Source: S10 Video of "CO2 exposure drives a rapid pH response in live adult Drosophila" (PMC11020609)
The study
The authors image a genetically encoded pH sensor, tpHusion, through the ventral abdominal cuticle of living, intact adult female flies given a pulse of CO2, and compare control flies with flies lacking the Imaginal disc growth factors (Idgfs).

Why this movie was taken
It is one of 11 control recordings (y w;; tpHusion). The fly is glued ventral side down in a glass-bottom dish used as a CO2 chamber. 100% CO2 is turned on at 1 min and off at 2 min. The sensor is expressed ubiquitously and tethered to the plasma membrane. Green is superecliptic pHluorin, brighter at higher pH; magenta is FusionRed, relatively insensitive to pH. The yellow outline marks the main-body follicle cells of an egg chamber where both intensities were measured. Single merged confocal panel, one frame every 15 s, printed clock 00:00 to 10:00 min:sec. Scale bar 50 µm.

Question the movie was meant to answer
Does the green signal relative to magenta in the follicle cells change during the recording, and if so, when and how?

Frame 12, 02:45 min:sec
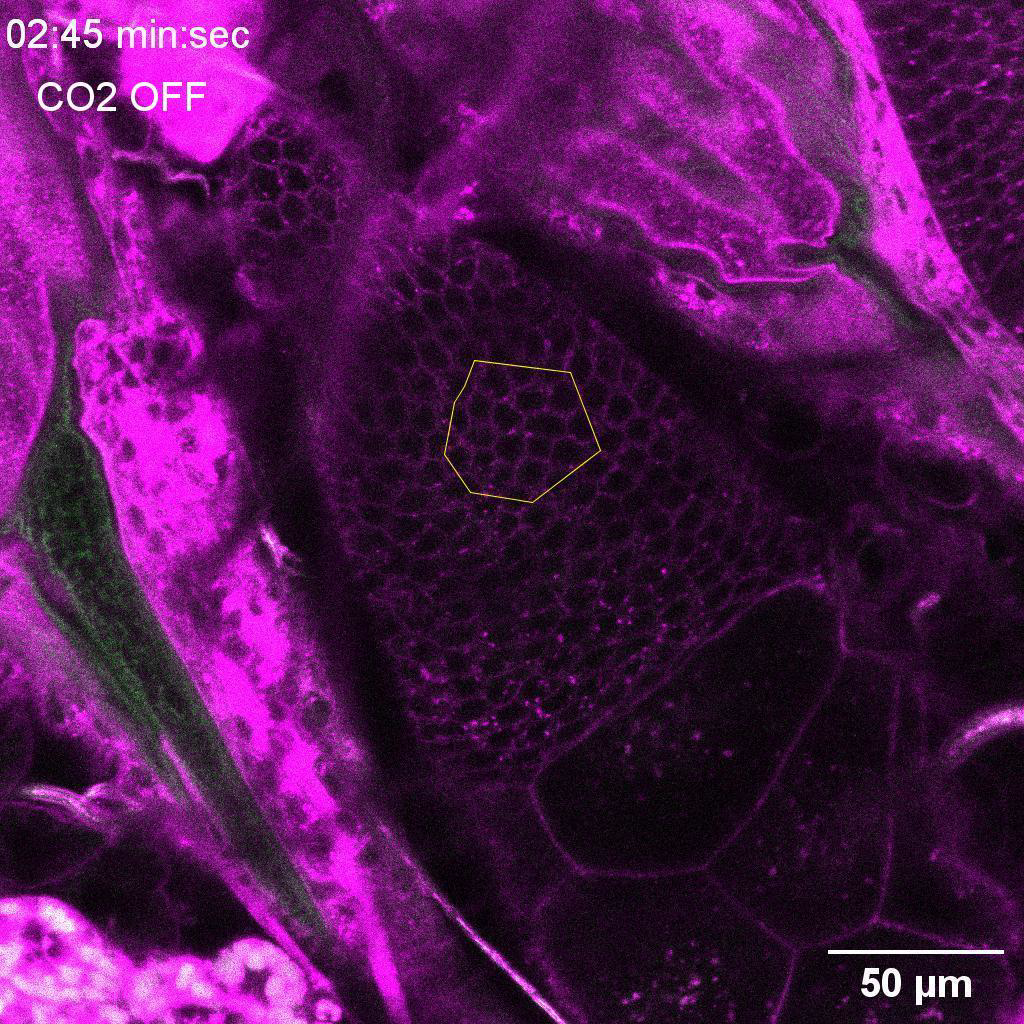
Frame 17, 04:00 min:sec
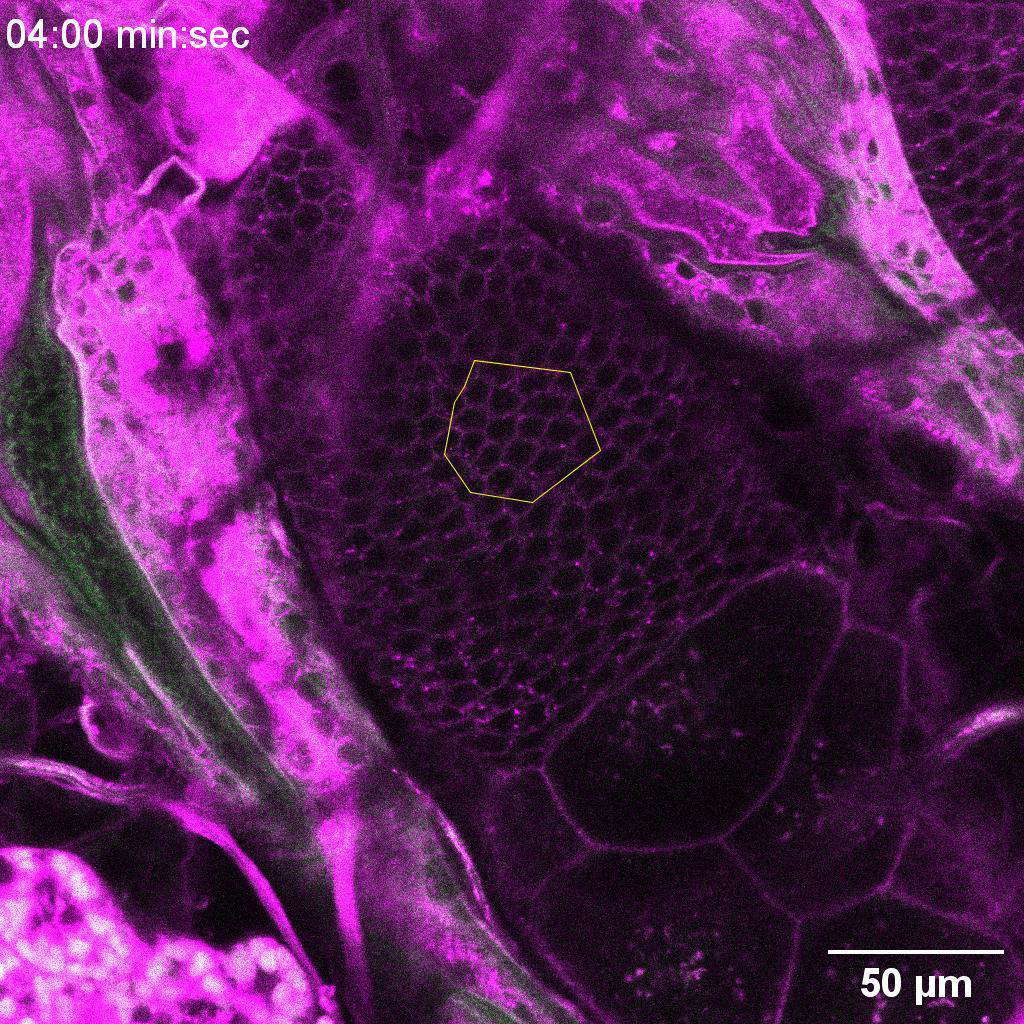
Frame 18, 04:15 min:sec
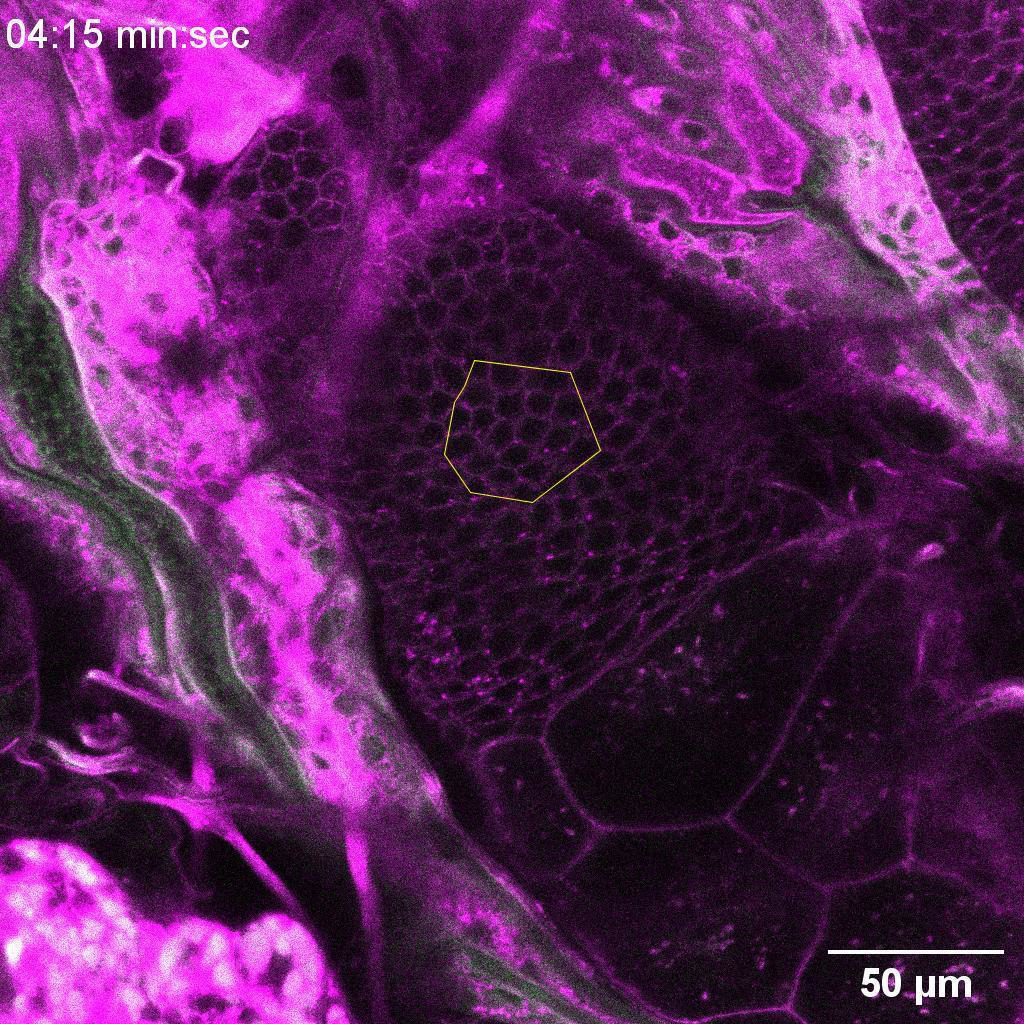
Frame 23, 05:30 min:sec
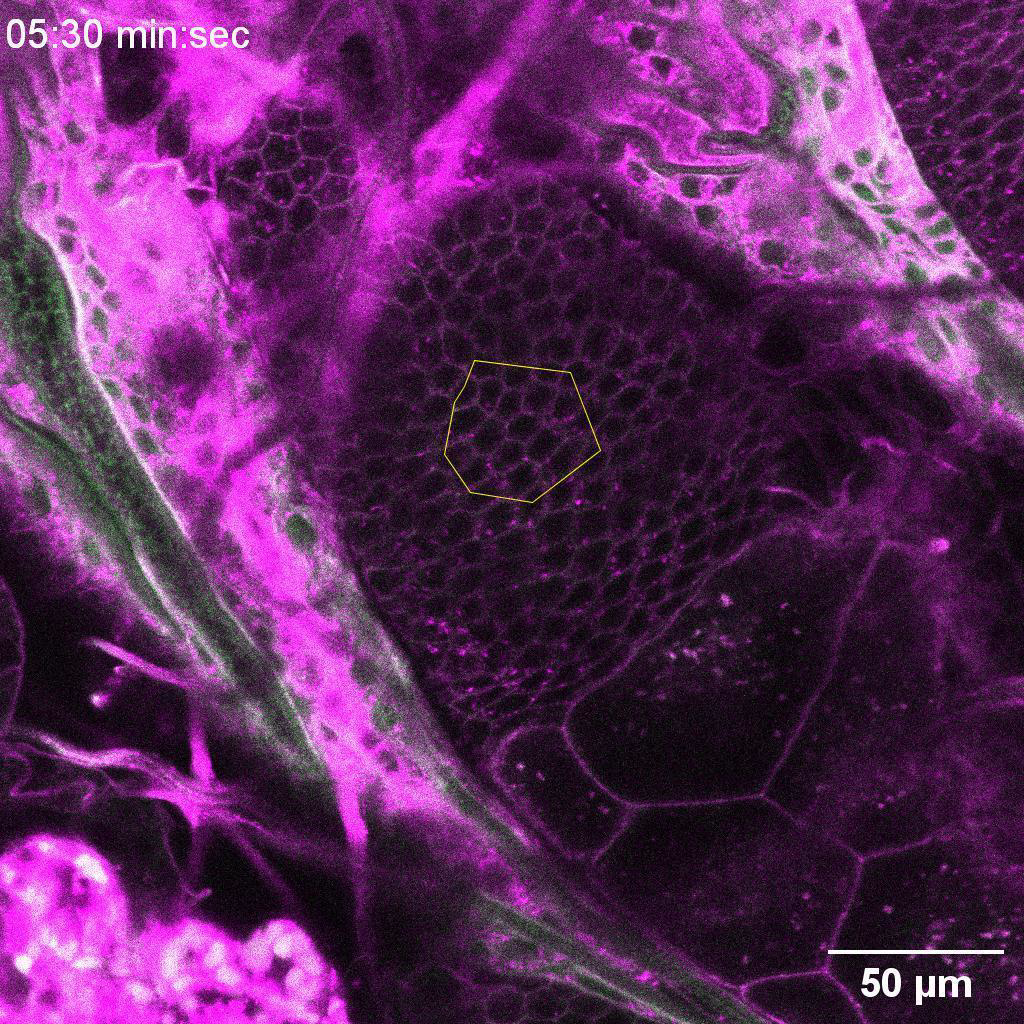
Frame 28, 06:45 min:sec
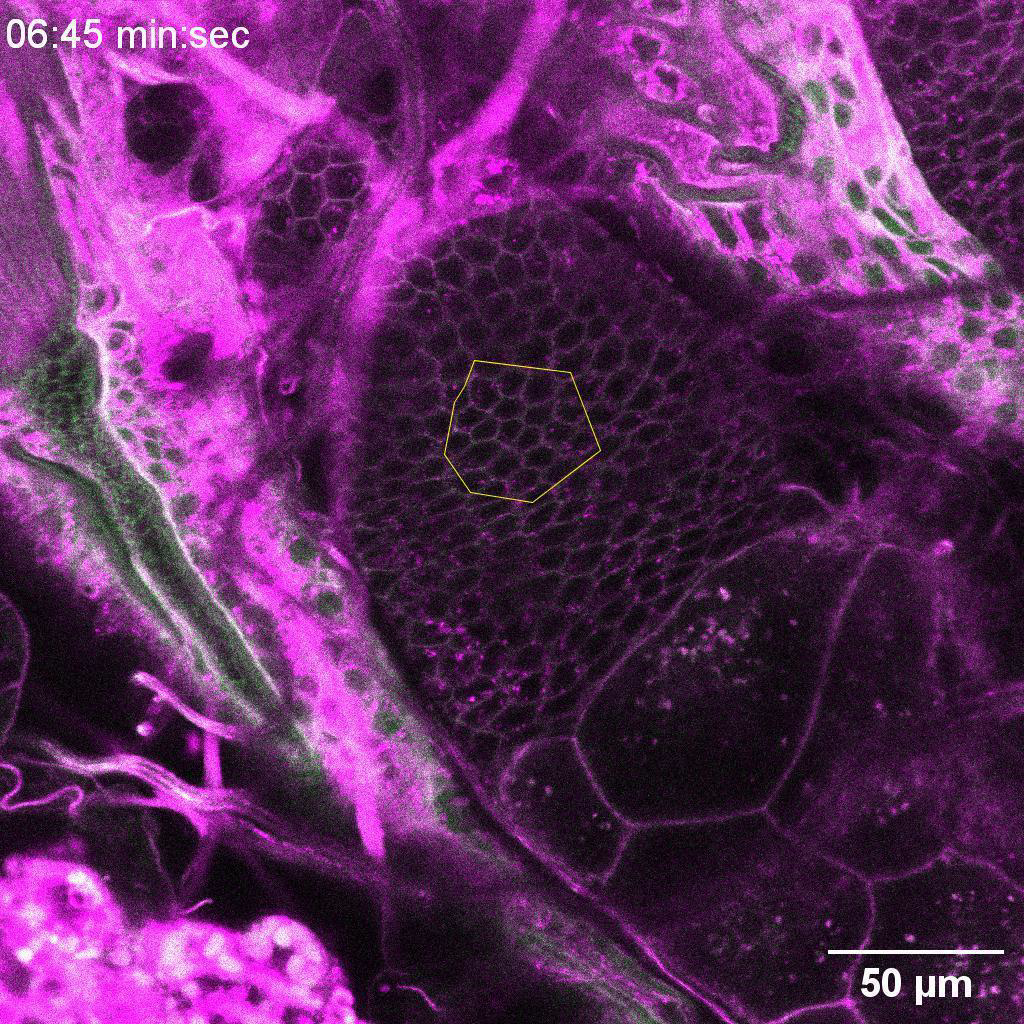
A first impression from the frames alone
PH-sensor recovery is nearly a straight ramp that ends in a plateau, not a decaying curve. Seen: the measured ratio goes from 0.24 (02:00) to 0.28 (02:45), 0.39 (04:15), 0.46 (05:30) and 0.55 (06:45), then flattens around 07:15-07:30. From 02:45 on it gains about 0.06-0.07 per minute with little slowing until near baseline. Established: when CO2 sets pH and bicarbonate stays roughly constant, pH varies with the negative log of pCO2, so exponential CO2 washout gives a linear pH rise. Inference: the ramp may mainly read whole-body CO2 clearance, with the plateau reached when pCO2 returns to its metabolic level, so tissue transporters need not set the rate. If so, the slope of this assay would report ventilation and tracheal function as much as cell pH regulation. A saturated exporter or sensor nonlinearity could also give a ramp.

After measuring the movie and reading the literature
Fly cell pH recovers steadily after CO2 pulse
After a one-minute CO2 pulse the pH signal in this fly's egg-chamber cells climbs back at a nearly constant rate for about five and a half minutes. Other control flies either slow from the start or keep rising past the starting level, and because the sensor is uncalibrated and CO2 was never measured, the shape cannot show whether leaving gas or the cells' own ion pumps set the pace.

Flies given one minute of pure CO2 acidify within seconds and take minutes to recover. In this control recording the pH-sensor ratio in the outlined follicle cells falls from 0.59 to 0.24, then climbs at an almost constant rate until about 07:30 and afterwards creeps up slightly. The first reader's numbers are right. Curvature between 02:00 and 07:30 is zero within error. That is seen, in one fly.

It is not a rule. A near-straight rise occurs in 3 of the 4 controls I measured, but only this one then flattens at baseline: S4 and S11 keep rising and S1 slows from the start. The paper plots this range; its control mean is mildly curved and ends near 1.2. Part of the late rise is not pH: in S4 green ends at 1.11 of its start while magenta has dropped to 0.81. Only S11 overshoots clearly in green, at 1.29.

Is CO2 simply leaving? The tests that would decide it (dish CO2, pulse length, transporter block, calibration) cannot be run on these movies. Some evidence favours gas clearance. In 6 of 6 movies the fall, while gas is driven in, takes a fraction of a minute to half, and recovery, after flow stops in a lidded dish with no described flush, takes 0.9 to 2.9 minutes. Nurse and follicle cells have similar recovery constants in 4 of 6 movies.

Other evidence goes against it. Nurse cells are slower in S10, where the box drifts, and in S2, and half-times vary as much within flies as between controls. A washout seen through a saturating sensor is preferred over an exponential in both time windows in only 2 of 5 movies, and in S1 the exponential wins. S11's overshoot is not expected if pH merely follows pCO2 back to rest. Linear ratio is also not linear pH: under plausible calibrations this fly's pH trace runs from straight to slowing.

I put gas clearance at about 40% and membrane transport, the authors' explanation, at about 30%; the specific claim that a straight line reveals log-linear CO2 washout cannot be judged. The authors already state that recovery includes clearing the chamber. What remains is a caution: recovery times here, including the genotype difference, may contain gas exchange. I saw faster recovery in only 1 of 2 mutant movies. Flushing the dish at 02:00, measuring its CO2, and calibrating the sensor would settle it.

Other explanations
1. Membrane transport is the main rate-setter (authors' explanation). About 30%. For: nurse cells differ from follicle cells in 2 of 6 movies; green overshoots baseline in S11 (1.29) and slightly in S4 (1.11), as expected if base is gained during the pulse (established principle, not tested here). Against: no transporter was tested, and cell types agree in 4 of 6.
2. A transporter at maximum giving a truly linear rise. About 5%. Against: S1 decelerates under the same protocol.
3. Straightness comes mostly from sensor curvature and display offset. About 75% as a contributor, compatible with any cause. With pKa 7.2, assumed resting pH 6.9-7.5 and 0-15% background, the curvature of S10 in pH goes from -0.001 +- 0.001 (straight) to -0.010 +- 0.001 (slowing). These calibration values are assumptions.
4. Drift, focus or bleaching. About 5% for the ramp: green triples while magenta changes about 15%, and a second egg chamber in S10 has green half-time 3.24 against 3.12 min. Much more likely for late ratios: S4's ratio of 1.37 is mostly lost magenta (0.81) with green only 1.11, and the authors mention bleaching after 8-10 min.
5. Anoxia during pure CO2 adding metabolic acid. About 15% as a contributor; untested.
No single cause can be picked: about 25%.

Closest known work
PMC11020609 (source, opened) is nearest: the same curves plotted; shape not analysed; transport credited, chamber clearance a caveat. Left as new: only the shape description and the comparison of nurse with follicle cells.
PMC7021318 (tpHusion, passages opened): ratio follows pH under nigericin in wing discs; no CO2 pulse or kinetics.
PMC2092388 (Drosophila anoxia, passages opened): whole-fly CO2 output; contrasts immediate gas exchange with 'prolonged first-order dilution washout' of a container, the same confound; no intracellular pH.
PMC10480191 (human sperm, passages opened): CO2 diffusion shifts pH in seconds, exchanger-driven alkalisation takes minutes; same question, different cell.
PMC4738247 (Idgfs and cuticle matrix, passages opened): depletion deforms larval cuticle; the passages show no adult tracheal or gas-exchange defect.
PMC11708215 (Bellymount-pulsed tracking, abstract only): imaging method; the opening shown mentions no pH.
Found none separating gas clearance from transport for follicle-cell pH in a living fly; the search covers only titles and abstracts of open papers.

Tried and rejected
Outline detectors in checks failed (a check misplaced S1's moving outline); replaced by a per-frame detector checked on overlays and eroded to drop the line. S2 uses its white outline from a check. Muscle and fat-band boxes in S10 drifted and were dropped; the S10 nurse box also drifts. Half-time spread within against between flies did not discriminate. Assumed calibrations gave no unique shape. My first reading that two controls overshoot in pH was narrowed: S4's is mostly magenta loss. In a check the nurse/follicle fit has no background term, although its printed heading says so. Searches found no direct precedent.

